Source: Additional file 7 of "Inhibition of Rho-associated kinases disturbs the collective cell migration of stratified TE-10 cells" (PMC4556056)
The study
The authors grow TE-10 cells, a line from a human esophageal squamous cell carcinoma, at very high density on glass inside a silicone stencil to make a multilayered sheet. They scrape away about half of the sheet with a slide, remove the stencil, film the remaining cells, and test the effect of ROCK inhibitors and of siRNAs against ROCKs or RhoA.

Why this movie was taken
It is an untreated-type control, with vehicle only. Cells express H2B-GFP, which labels chromatin, so green shows nuclei; cell bodies and borders are not labelled. Single panel, fluorescence time-lapse. The dark area is the cell-free side. The methods give one image every 15 or 30 min for 48 h, starting 24 h after wounding; about 96 distinct frames would fit 30 min, but this is not stated for this file. No clock or scale bar. Additional file 6 is probably the matching phase-contrast movie; which inhibitor it is a control for is not stated.

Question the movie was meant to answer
How do the cells at the wound edge and those behind it behave over time without ROCK inhibition?

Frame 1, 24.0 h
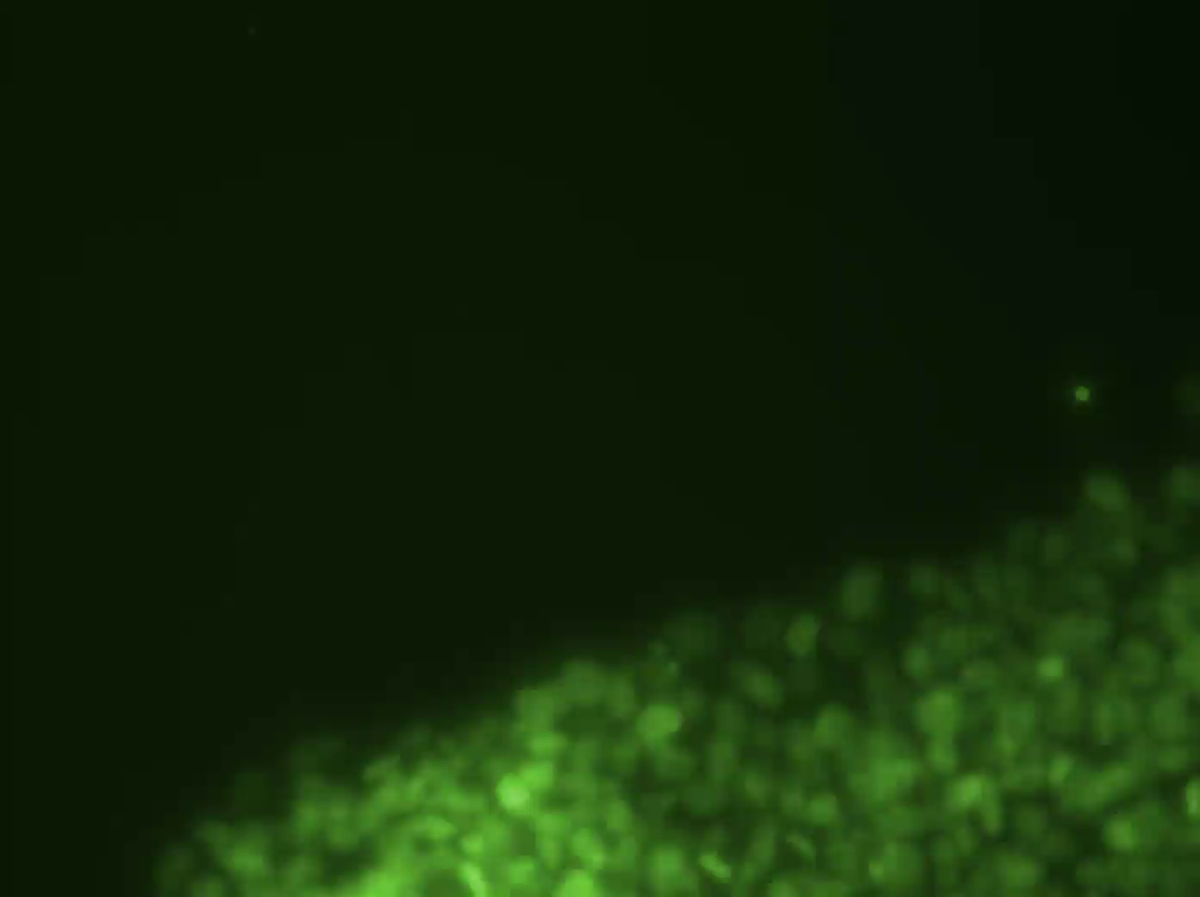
TE-10 carcinoma cells here form a multilayered sheet, cut so that one side faces bare glass. In epithelia generally, cells at such an edge push out Rac- and Arp2/3-driven lamellipodia and grip the substrate through integrins, while cadherin junctions tie them to the cells behind. RhoA activates ROCK, which raises myosin II activity by phosphorylating its light chain and inhibiting myosin phosphatase. The resulting contractility can hold the sheet together, tense its margin and retract cell rears, so it may either restrain or assist advance. With vehicle only, ROCK remains active, and this movie sets the baseline: whether edge cells lead, and whether cells behind follow, pile up or spread out of the stack. H2B-GFP reports chromatin only, so lamellipodia and junctions must be inferred from how nuclei move.

A day after wounding, the sheet is still cohesive, with a continuous, slightly uneven front and no clear stream of nuclei ahead of it. Along one stretch, nuclei overlap into a bright, blurred mass right up to the margin, probably because cells are stacked there, although expression also varies between cells. Farther along the front, edge nuclei are dimmer and more separate, suggesting a thinner margin where cells may already have begun to spread.

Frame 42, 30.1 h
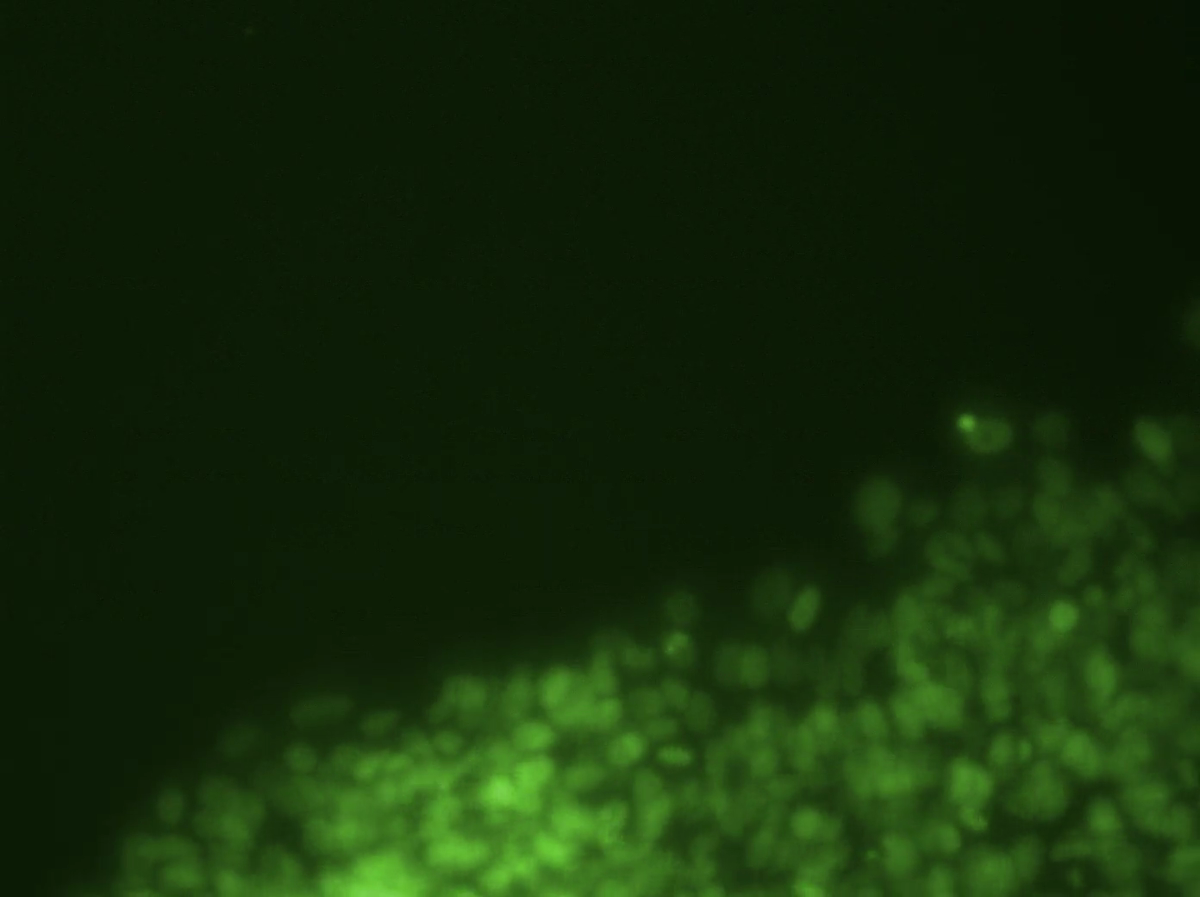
The sheet is now moving onto the glass, unevenly and with its cells still together, so ROCK activity here is compatible with collective advance. Along the thinner margin, leading nuclei travel two to three nuclear lengths, mostly after 27 h, and one runs partly along the edge. A bright nucleus several rows behind moves outward about one, so cells behind follow, but more slowly, and the margin loosens. The densely stacked stretch advances less, perhaps because its cells have yet to spread out of the pile.

A bright speck jumps toward the edge by 24.4 h, away again by 25 h and back by 27 h, then stays on or beside a leading nucleus from 28 h. The matching phase-contrast film shows it as a round, refractile body, so it is probably a loose dead cell or debris that drifts until it catches on that cell; steady rearward actin flow would not carry it back and forth.

Cells divide while migrating: at the margin, one chromatin plate at 25 h becomes two masses at 26.1 h, consistent with metaphase then anaphase. Not every mitosis is so quick: just behind the stack's margin, a brighter plate splits by 26.5 h, while the plate beside it, also present at 25 h, only turns and is still unsplit at 30.1 h, suggesting a delay. Division adds cells, but displacement of existing nuclei shows true migration.

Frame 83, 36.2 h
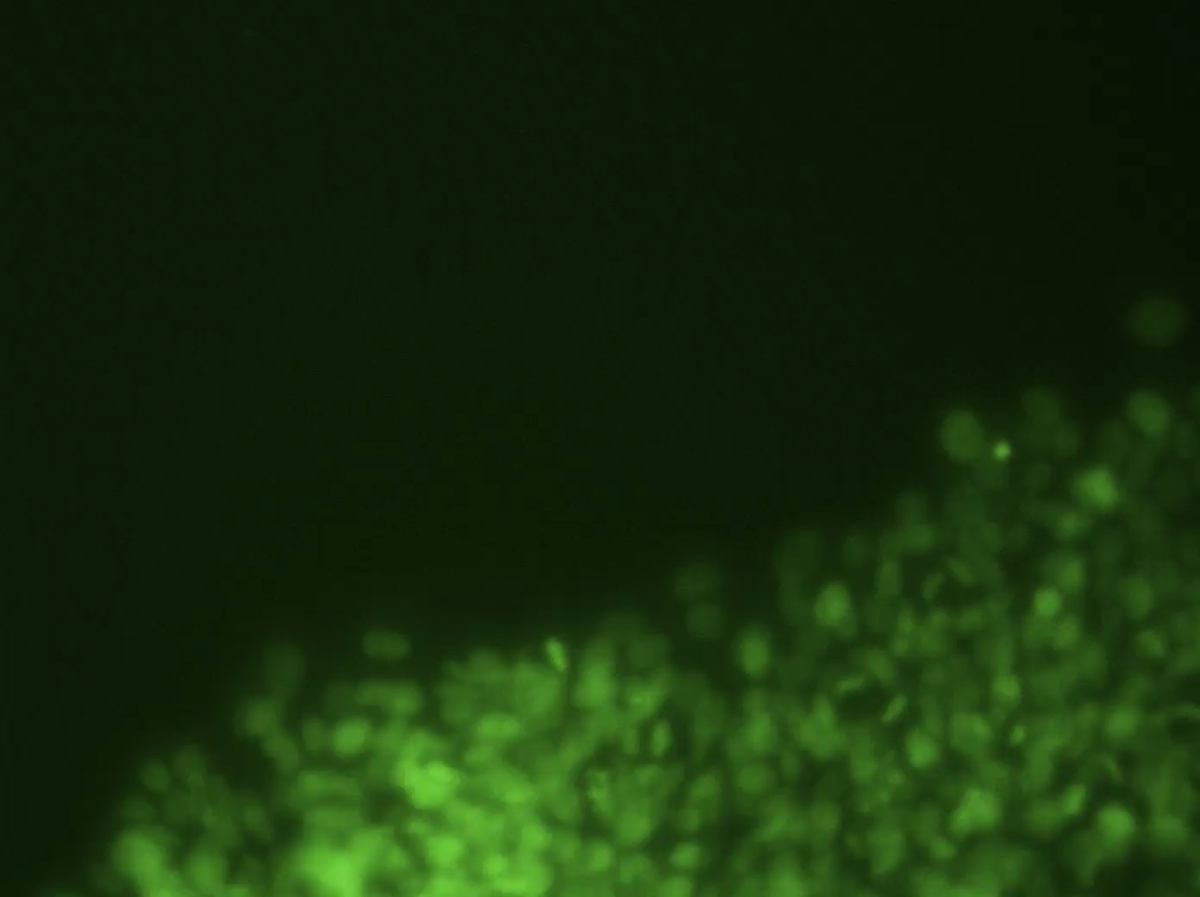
The sheet keeps advancing as one body, but its pattern has reversed. Parts of the stacked stretch push out by roughly one to one and a half nuclear lengths, while leading nuclei on the thinner margin nearly stall or slide along the edge. Nuclei behind that margin fill its notch, and one former edge nucleus ends up behind newer neighbours. Gaps open within the stack, so its cells are probably spreading onto the glass, though z-order cannot be seen.

Division accompanies this advance. Near the margin, chromatin plates at 32.2 h become paired bars at 33.2 h, and a leading nucleus condenses and splits in the same hour. Mitotic rounding would briefly weaken adhesion and might slow the front locally. One condensed edge nucleus persists from 32 to 36 h, too long for ordinary metaphase; it may be arrested, dying or squeezed. The plate just behind the stack's margin, unsplit since 25 h, still turns inside a dark, nucleus-free zone, as expected of a rounded cell held in mitosis, probably by checkpoint signalling from poorly attached chromosomes.

The speck crosses its companion nucleus and lies behind it by 33–34 h, then returns beside it. It therefore probably rides loosely on that cell's upper surface, where actin flow could move it.

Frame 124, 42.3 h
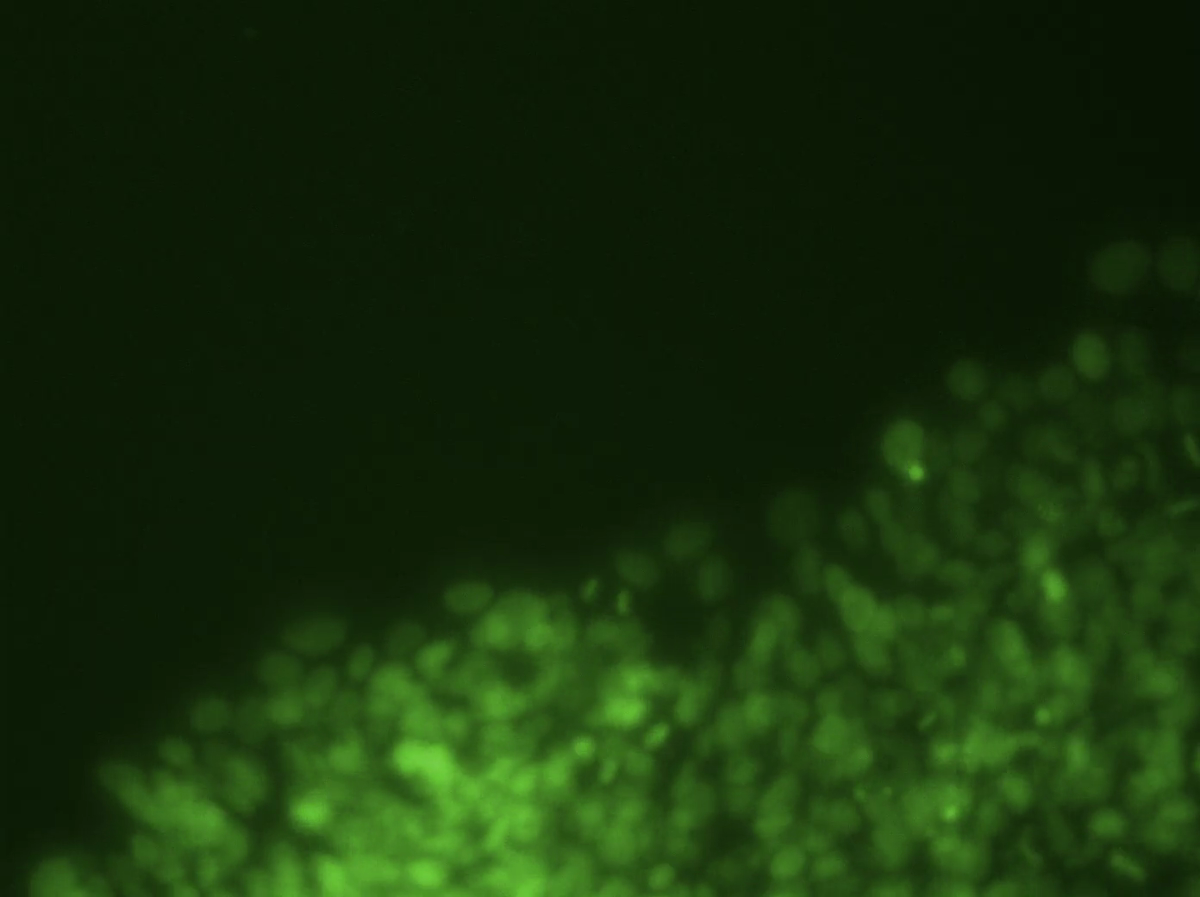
The sheet keeps advancing, now along both stretches, and second-row cells keep pace with the leaders. On the thinner margin the farthest nucleus gains about one nuclear length, while one behind it gains nearly two. An edge nucleus on the stacked stretch travels about two, partly along the front. Gaps widen behind the margin without leaders breaking away, so cells are probably spreading while junctions still hold them together.

The condensed edge nucleus that seemed arrested or dying stays a compact rod until 38.3 h and separates into two bodies by 38.8 h, so its mitosis was delayed more than six hours but completed, perhaps because crowding hindered rounding or spindle orientation. Another pair nearby at 42.3 h is probably a separate division. The plate behind the stack's margin, first seen at 25 h, is still unsplit. Behind the thinner margin, a large, bright nucleus becomes three or four lumps between 37.3 and 38.3 h, while phase contrast shows its rounded cell breaking into lobes; this could be a multipolar division or death.

The speck moves round its companion nucleus, lying on the free side at 38.8 h and at the rear by 40.4 h. Simple rearward actin flow cannot explain this, and its cell-like size makes transport inside the cell unlikely; a loose tether on the cell's surface fits better.

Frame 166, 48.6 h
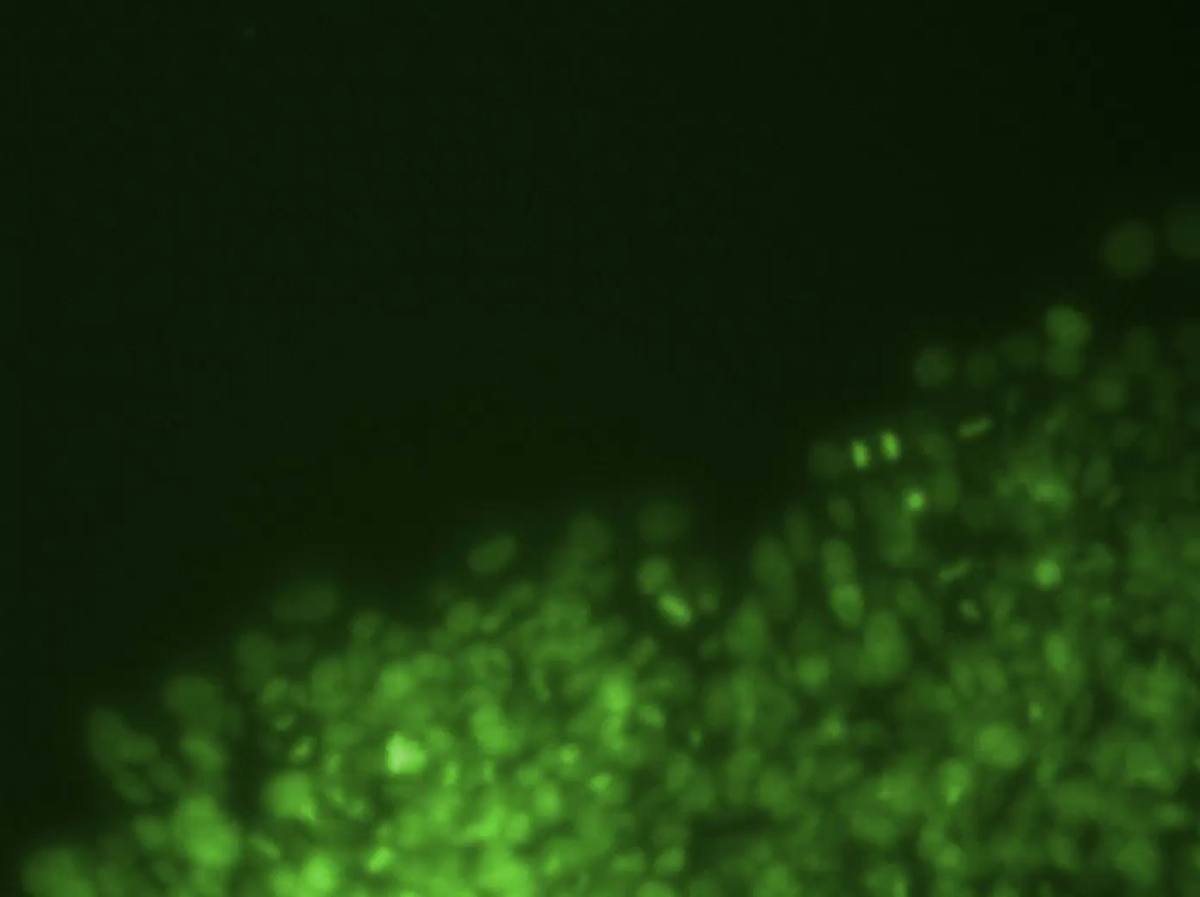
The sheet still advances without shedding leaders, while mitosis locally interrupts the margin. On the stacked stretch, edge nuclei gain up to about one nuclear length and the dense mass behind them resolves into more separate nuclei, consistent with cells spreading out of the pile. The farthest nucleus on the thinner margin gains less than half a length.

The cell bridging the notch withdraws by entering mitosis. Its large, dim nucleus is still in interphase at 45.5 h, condenses at 45.9 h, slides about two nuclear lengths along the front to the neighbouring edge cells and separates into two chromatin masses by 47 h. The notch then deepens to nearly three nuclear lengths. The matching phase-contrast film shows the cell rounding up as it goes, so this is mitotic rounding, which in HeLa cells is driven by RhoA, Rho-kinase and myosin II (PMC3763371), rather than front-to-front migration.

The speck's companion, still unmistakably a margin cell, also rounds up in phase contrast, holds a plate from 47 to 48 h and forms paired bars by 48.6 h, so edge position does not preclude proliferation. The speck had separated from this nucleus by 44.4 h and stays nearly in place, so its hold on that cell was loose. Just behind the stack, the plate first seen at 25 h remains unsplit, an arrest of about a day.

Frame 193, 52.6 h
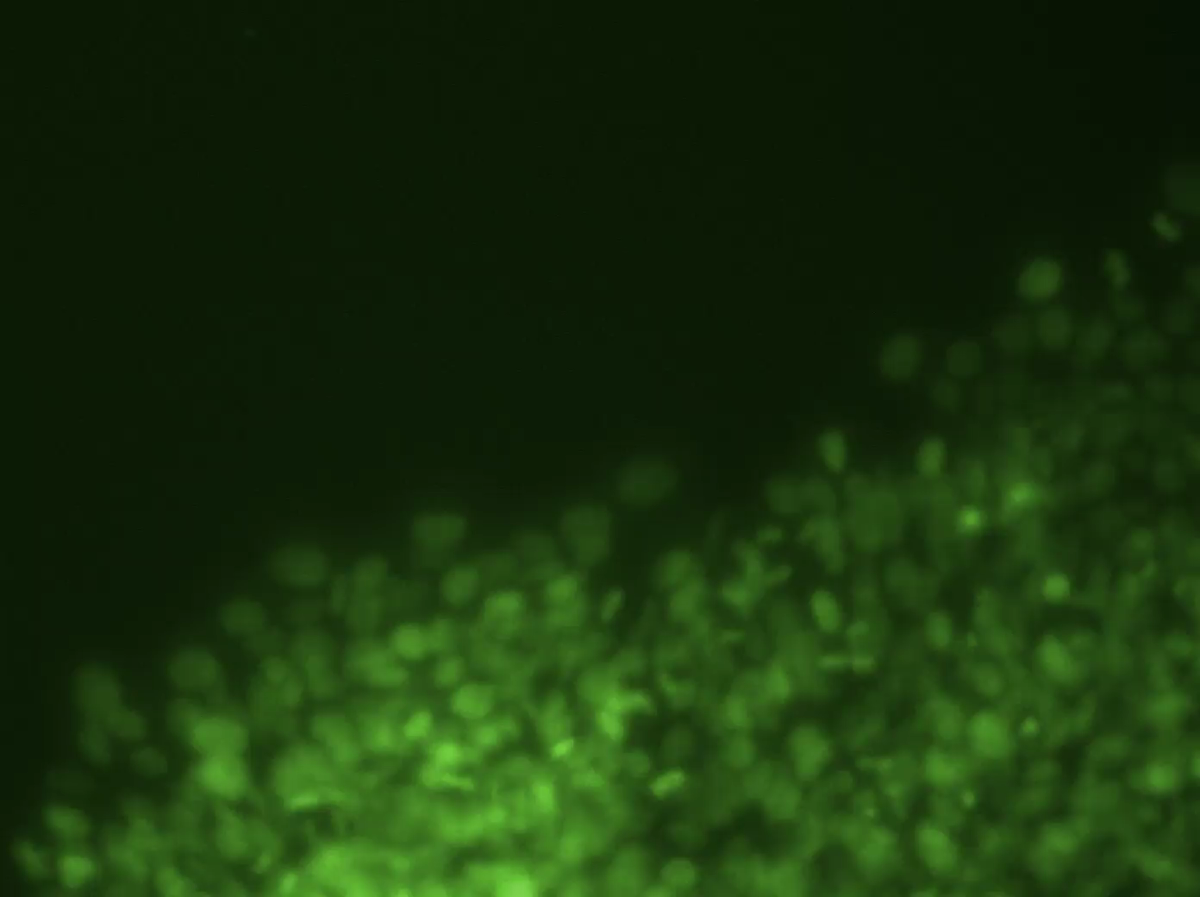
The sheet keeps advancing as one body while cells on its margin divide without leaving it. Edge nuclei on both stretches gain up to about one nuclear length, and the front of the stack resolves further into separate nuclei, so spreading out of the pile probably continues. The sister chromatin masses seen at 48.6 h lie nearly two nuclear lengths apart along the margin by 49.9 h; both stay there, decondensing. A leading nucleus on the thinner margin forms a ring at 51.3 h, a plate at 52 h and two bodies at 52.6 h, again separating roughly along the front. Such divisions would lengthen the edge more than push it outward.

Another margin cell, beside the stack, condenses by 49.5 h, holds a three-armed chromatin plate from 50.1 to 51.6 h, then yields three bodies by 52.2 h. This is a tripolar anaphase, often caused in carcinomas by extra centrosomes or earlier failed cytokinesis. In the matching phase-contrast film the cell hardly rounds up. In epithelial cells, weak cortical contractility hinders clustering of extra centrosomes (PMC5748979), which could apply here, but under vehicle only, ROCK inhibition cannot be the cause.

The plate behind the stack's margin stays condensed until 51.1 h, about 26 h in all, then is lost among bright neighbours without a visible anaphase; it may have died or left mitosis undivided.

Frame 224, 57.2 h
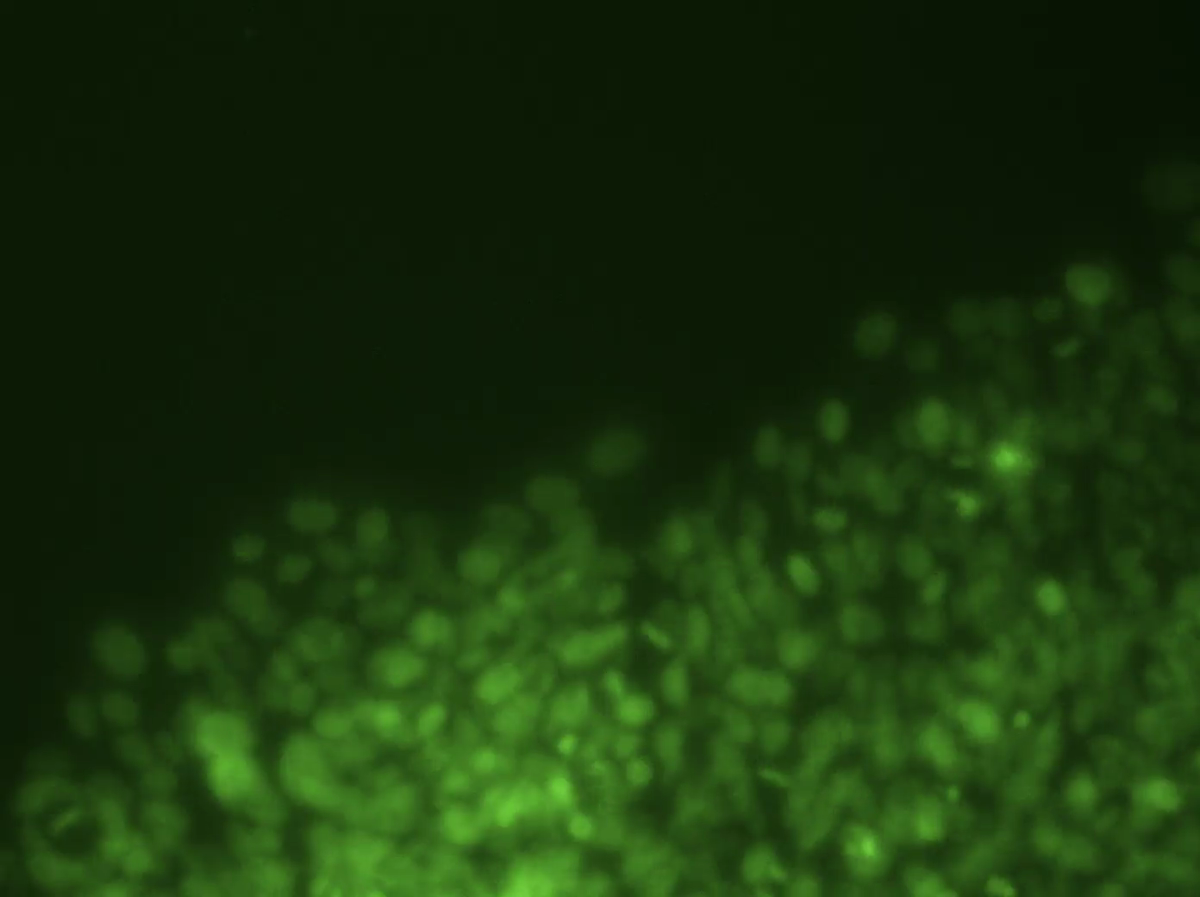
The sheet continues to advance cohesively, and its edge cells exchange places as they go. On the stacked stretch, one edge nucleus travels over two nuclear lengths, mostly along the front; on the thinner margin, a leader slides back along the edge until 55 h while second-row nuclei come up beside it. Leadership is therefore probably shared and transient. Elongated nuclei behind the notch align toward the gap, suggesting cells stretched or squeezed as they stream forward.

Mitosis is frequent at and just behind the stack's margin. An edge nucleus still in interphase at 55.8 h is a plate at 56.5 h and two bodies at 57.2 h, set obliquely to the front with one behind the other, so margin divisions need not lengthen the edge. Deeper in, a plate sits in a dark, nucleus-free ring at 57.2 h, probably a rounded cell displacing its neighbours. A chromatin rod near the notch persists from 52.6 to 56.5 h, suggesting another delayed mitosis; its outcome is unclear.

